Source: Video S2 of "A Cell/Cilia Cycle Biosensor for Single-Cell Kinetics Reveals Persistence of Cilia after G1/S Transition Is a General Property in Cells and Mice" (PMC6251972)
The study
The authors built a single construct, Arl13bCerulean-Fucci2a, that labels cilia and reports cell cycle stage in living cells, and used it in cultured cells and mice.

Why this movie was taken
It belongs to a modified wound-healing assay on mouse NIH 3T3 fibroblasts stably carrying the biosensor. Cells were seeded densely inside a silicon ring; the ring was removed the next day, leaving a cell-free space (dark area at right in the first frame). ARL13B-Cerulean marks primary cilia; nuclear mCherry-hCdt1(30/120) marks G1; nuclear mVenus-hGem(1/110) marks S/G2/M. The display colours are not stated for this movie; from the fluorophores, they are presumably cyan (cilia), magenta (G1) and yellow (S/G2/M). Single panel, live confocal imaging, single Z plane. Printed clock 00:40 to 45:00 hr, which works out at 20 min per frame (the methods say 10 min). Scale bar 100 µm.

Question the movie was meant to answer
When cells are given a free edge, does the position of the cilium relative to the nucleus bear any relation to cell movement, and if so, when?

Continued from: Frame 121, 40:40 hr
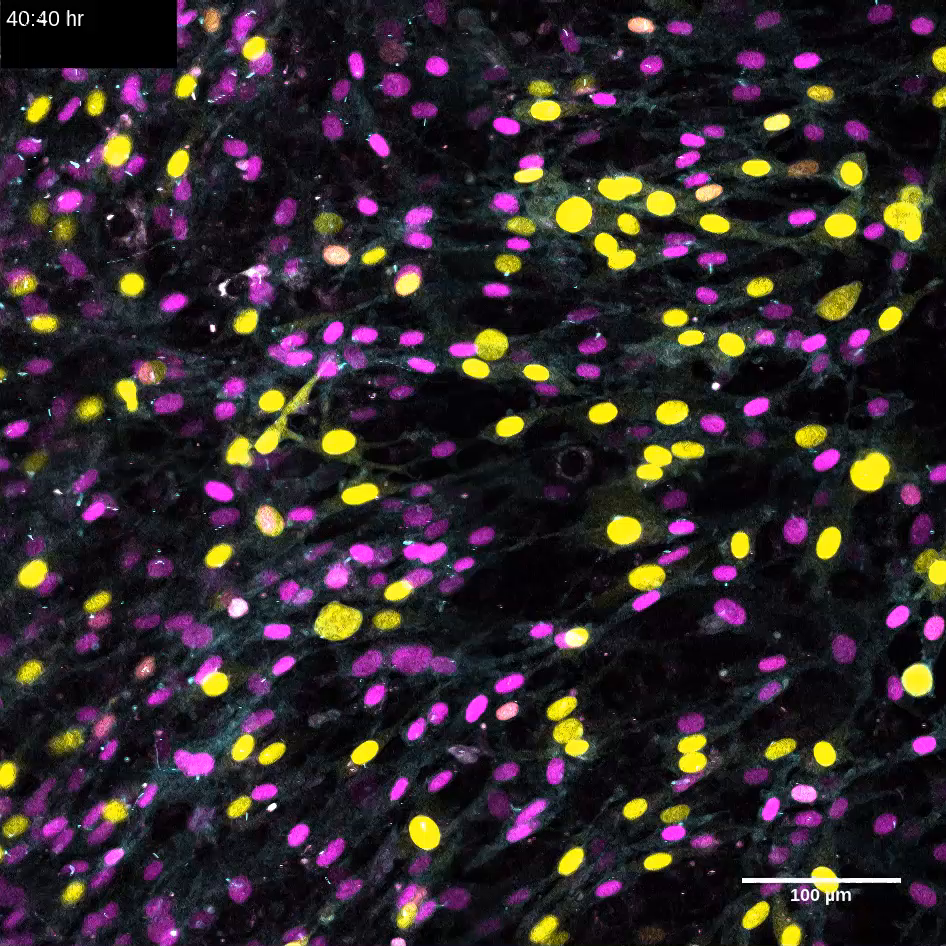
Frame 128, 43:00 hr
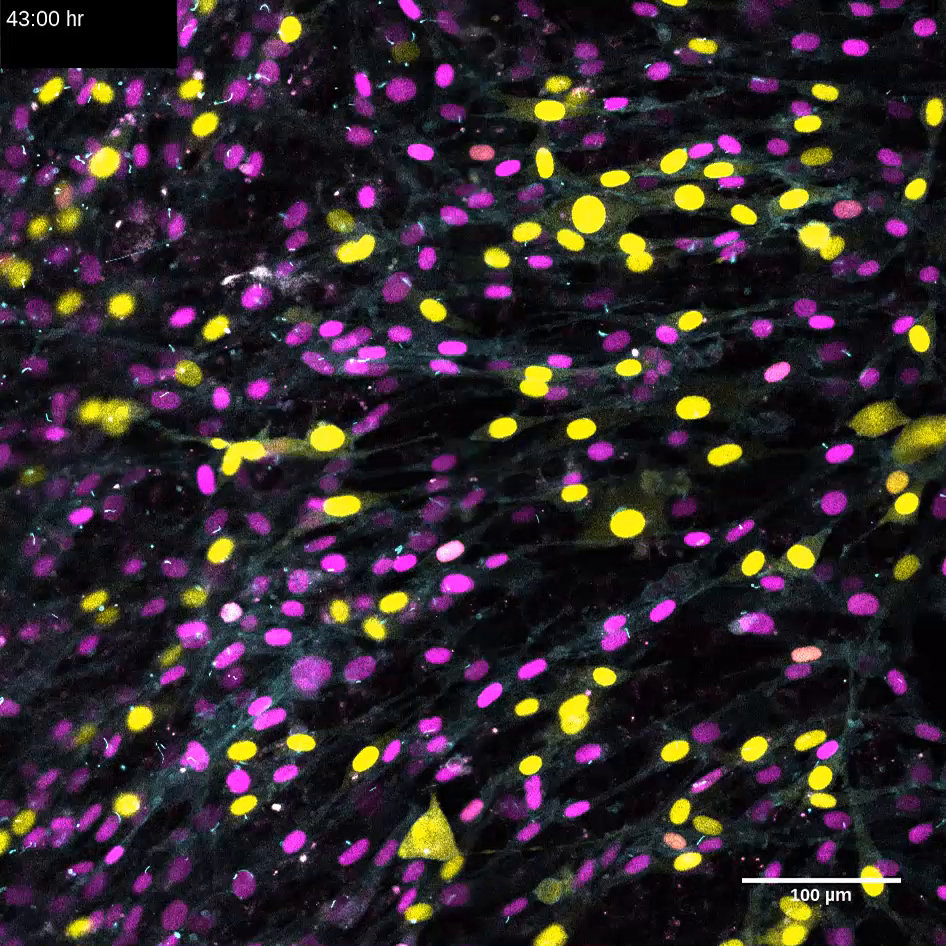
Mitosis now sweeps through many of the migrating fibroblasts, again at each cell's own pace. In the upper stream, one hGem cell fills with reporter by 42:20, is two faint hGem rings at 42:40 and Cerulean-outlined cells by 43:00. Farther down, a second rounds at 42:40 and is a faint pair 20 min later; another fills by 42:20 and has lost its signal by 43:00. At 43:00 two large neighbours fill almost together, and the very large lower-border cell fills while keeping its taper. By contrast, another very large hGem nucleus in the upper stream still stays intact.

S-phase entry continues at different speeds of movement: one dual-labelled nucleus becomes hGem-only by 42:00 while moving about 25 µm outward, whereas another gains hGem over two hours almost in place.

The cell with hGem in its process stays unchanged in reporter for over two hours more, supporting expression or leakage over mitosis. ARL13B rods show no clear common orientation.

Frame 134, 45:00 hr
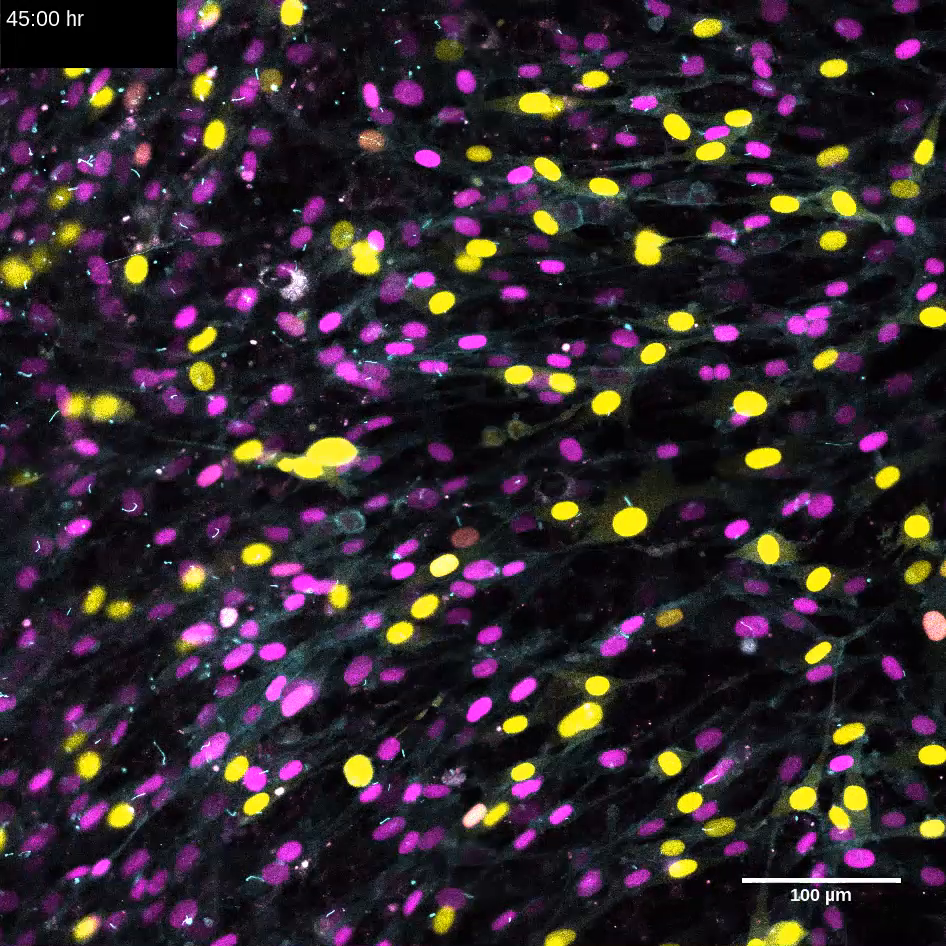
Mitosis finally takes one of the very large upper-stream fibroblasts that had kept an intact nucleus, so its G2 was long rather than blocked. hGem fills it by 43:40, while it is still tapered; it rounds by 44:20 and is replaced by two Cerulean-outlined daughters by 44:40. A neighbour fills as it starts, becomes two faint hGem rings by 44:40 and loses hGem by 45:00. A third cell is rounding at 45:00. The lower-border giant goes from tapered to a lobed cluster within 20 min; I cannot tell whether that is two daughters or more.

S-phase entry still sets no pace: two dual-labelled nuclei become hGem-only while moving about 30-40 µm outward, another almost in place.

An ARL13B rod lies against a large hGem nucleus, so a cilium may persist past G1, though ownership is unproven. Division and spreading have filled much of the field with aligned streams, yet the rods share no obvious orientation. Any link to movement must come from measuring each cell as it moves.

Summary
NIH 3T3 fibroblasts given open space spread, migrate, and keep cycling. ARL13B marks primary cilia. hCdt1 marks G1 and disappears as S phase begins; hGem marks S/G2/M and is destroyed late in mitosis.

At 00:40 border cells already protrude into the space, and by 06:20 uneven groups are advancing. The first leader of the upper group divides at its tip around 06:00, and one daughter leads by 09:20. Between 12:40 and 17:20 the front breaks into streams and lone cells, some of which turn back or rejoin. Nuclei move outward, inward or along the edge at up to about 60 µm/h.

Divisions at first outnumber S-phase entries, so hGem nuclei fall from about 34% to 14% by about 09:00; S-phase entry then picks up and hGem recovers to about 30% by about 23:00. Mitoses cluster in the lower lobe at 15:20-17:20 and recur later. hGem fills the cell, usually rounding follows, then faint daughters appear and respread. Cells in either reporter state move, so neither G1 arrest nor cilium loss is required for migration. By 36:00-45:00 dividing, aligned cells occupy much of the former space, with gaps remaining between streams.

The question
This movie gives a partial answer. ARL13B rods share no obvious orientation in the intact sheet, at the loosened front or in the aligned streams. I paired each clear rod with its nucleus where only one lay close (about one nucleus in seven) and compared the rod's side with that nucleus's travel over an hour before and after. During persistent movement at 12 µm/h or more, rods showed no detectable bias to front or rear (mean cosine -0.08 with past and -0.05 with coming travel; both 95% intervals include zero). Rods lay toward the rear of nuclei that had just stopped (-0.22, interval -0.35 to -0.08) or were turning (-0.22, -0.38 to -0.06), and slightly to the front of nuclei about to start moving (+0.16, 0.02 to 0.29).

So any relation appears weakly, around starts, stops and turns, and not during steady migration. The simplest reading is that the nucleus shuttles past a steadier centrosome; nothing here shows that the cilium steers. Several groups were compared, the effects are small, and wrong pairing in one plane would dilute a stronger relation. Z-stacks and hand-checked tracks are needed.

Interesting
1. A large fibroblast apparently left G2 without dividing: hGem faded as hCdt1 rose (18:20-21:20), and the cell stayed single to 31:20. This could be premature APC/C-Cdh1 activation, which p21 promotes in G2 after DNA damage in other cells (PMC5418196), yielding a tetraploid G1-like cell. Moderately sure of the event, unsure of its cause. Test: p21 and DNA-damage reporters, DNA content, and lower light dose.

2. A cilium seems to outlast the G1/S transition. An ARL13B rod travels with one large nucleus while hCdt1 gives way to hGem (23:20-25:00) and is still over it at 29:20. Cilia are often described as lost on cell-cycle re-entry, with exceptions (PMC3781298). Fairly confident, less so of ownership. Test: z-stacks with a centriole marker, following single cells from G1 to mitosis.

3. From about 20:00, hGem nuclei are commoner in the half of the field that was opened (about 30-40%) than deep in the sheet (about 20-25%). Relief of crowding may shorten G1. Moderate confidence, since overlapping layers and focus differ between the regions. Test: lineage tracking with local density measured, against a confluent control.

